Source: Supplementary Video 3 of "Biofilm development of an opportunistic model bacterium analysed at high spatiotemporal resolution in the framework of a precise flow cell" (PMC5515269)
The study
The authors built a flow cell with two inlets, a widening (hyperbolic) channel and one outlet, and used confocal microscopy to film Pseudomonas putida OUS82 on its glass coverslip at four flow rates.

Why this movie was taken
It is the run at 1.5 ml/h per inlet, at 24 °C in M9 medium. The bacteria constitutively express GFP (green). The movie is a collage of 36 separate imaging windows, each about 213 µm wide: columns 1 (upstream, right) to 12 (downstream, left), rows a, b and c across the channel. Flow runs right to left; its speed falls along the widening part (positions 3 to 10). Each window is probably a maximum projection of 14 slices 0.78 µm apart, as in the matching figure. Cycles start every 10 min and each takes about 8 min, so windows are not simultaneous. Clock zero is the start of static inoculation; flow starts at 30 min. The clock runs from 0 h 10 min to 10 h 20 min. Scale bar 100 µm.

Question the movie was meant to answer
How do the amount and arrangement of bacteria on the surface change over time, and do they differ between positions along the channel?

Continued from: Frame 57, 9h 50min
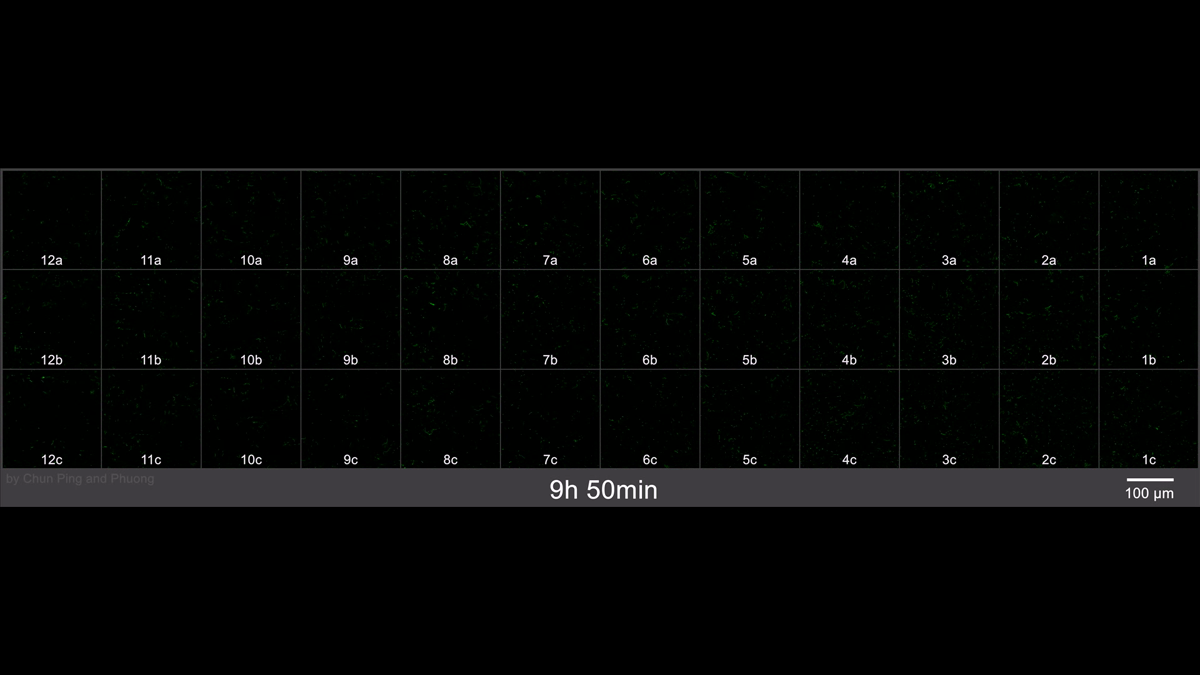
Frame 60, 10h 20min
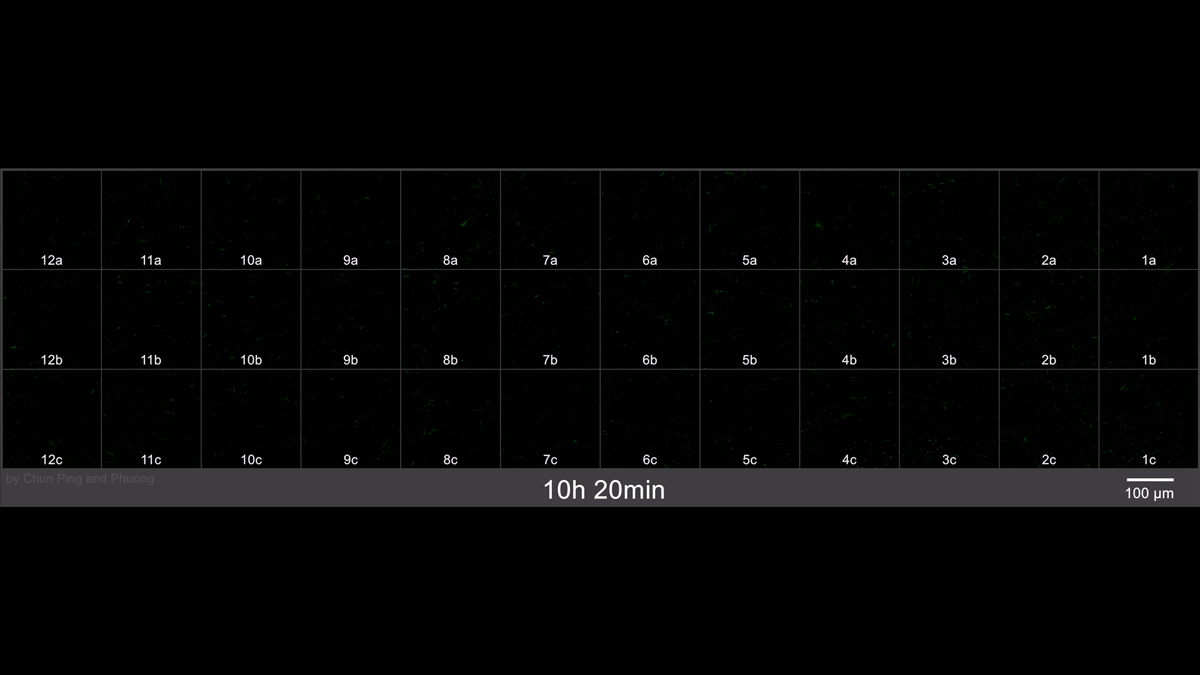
The last remnants of the biofilm keep thinning, and by 10 h 20 min only a sparse, dim set of cells is detectable on the glass. In 7b, 6b and 6c most of the short objects fade or vanish gradually, with no second wave of loosening and no regrowth. A thin curved group in 6b, a spot in 7c and one at the nearby edge of 5b hold their sites throughout. These holdouts probably kept their LapA or matrix, perhaps because not every cell's cyclic-di-GMP fell far enough.

Short straight streaks lie along the flow axis in single frames, in 7b at 10 h and in 5b at 10 h 20 min. They are probably cells moving with the flow while the optical sections were taken, which would show washing-out directly. Specks do not collect elsewhere. The remaining signal also dims, so low oxygen, focus or detection may hide cells still attached, and the final count is a lower limit.

Over the run, founders set where biomass grew, while the later loosening ran broadly from downstream to upstream and from row a to row c. That order suggests failing supply rather than shear, though neither supply nor LapA was measured.

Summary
P. putida colonises glass by balancing adhesion and growth against release. In other work, the adhesin LapA holds cells while cyclic-di-GMP is high; starvation lets the protease LapG cut it loose (PMC5741744). Here, most scattered founders (10 min) stayed attached after flow began at 30 min. They brightened and enlarged in place, with signal rising at a broadly steady pace, and by 4 h 30 min many sites were probably small groups of daughters. By 7 h 30 min these had become broad microcolonies, touching where founders lay close, with little visible recruitment.

From about 7 h 30 to 7 h 50 min specks, probably single cells, filled the gaps and colonies frayed, first at the downstream end. Loosening ran broadly from downstream to upstream and from row a to row c, reaching 1a by 8 h 10 min and 1c by 8 h 30 min. Many released cells seem to have rested on bare glass before leaving. Colonies then thinned over the next hour or more, leaving few detectable cells at 10 h 20 min. Failing supply probably triggered LapA release, but neither was measured. Focus or low oxygen may have dimmed GFP and exaggerated the loss.

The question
The movie answers partly. Attached bacteria rise from scattered cells (10 min) through small groups (4 h 30 min) to microcolonies (7 h 30 min), then largely disappear (10 h 20 min). Positions differ in two ways. Columns 8 to 11 are crowded and column 4 sparse during growth, a pattern largely present before flow, so founder density probably sets it. Timing of dispersal also differs: at 8 h 20 min downstream colonies are frayed while those in 2c and 1c remain mostly compact. By 9 h 50 min the contrast has reversed, with fewer detectable bacteria in columns 9 to 11 than in column 4. An effect of flow speed cannot be isolated, because speed, seeding and upstream consumption vary together in one run, and changing brightness prevents reliable counting.

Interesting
1. Dispersal advances against the flow and across the rows (7 h 30 min to 8 h 30 min). Cells may respond to oxygen or nutrient supply failing first downstream and on one side. In two companion runs (Videos 2 and 4) the inlet end also held out longest, but the last row to loosen there was c in one and a in the other, so the upstream advance recurs while the favoured side does not. I am fairly confident of the order, moderately of the cause. Oxygen sensors, swapping the inlets and a lapG mutant, which should stay attached, would test it.

2. Freed cells may pause before they go. Specks on bare glass rise about thirty-fold between 7 h and 8 h 20 min, and roughly half keep their spots for 10 min, yet few do for an hour. Cells may loosen from their siblings before they lose their hold on the glass, or settle again briefly. I am fairly confident of the pause, unsure of the reason. Faster imaging of single cells with LapA labelled would separate these.

3. A few groups hold their sites through dispersal, as in 2b and 6b. They may keep more LapA or matrix, or higher cyclic-di-GMP. I am fairly sure they persist, unsure why. A cyclic-di-GMP reporter with LapA labelling, followed by restored medium, would show whether holdouts differ and can refound the biofilm.

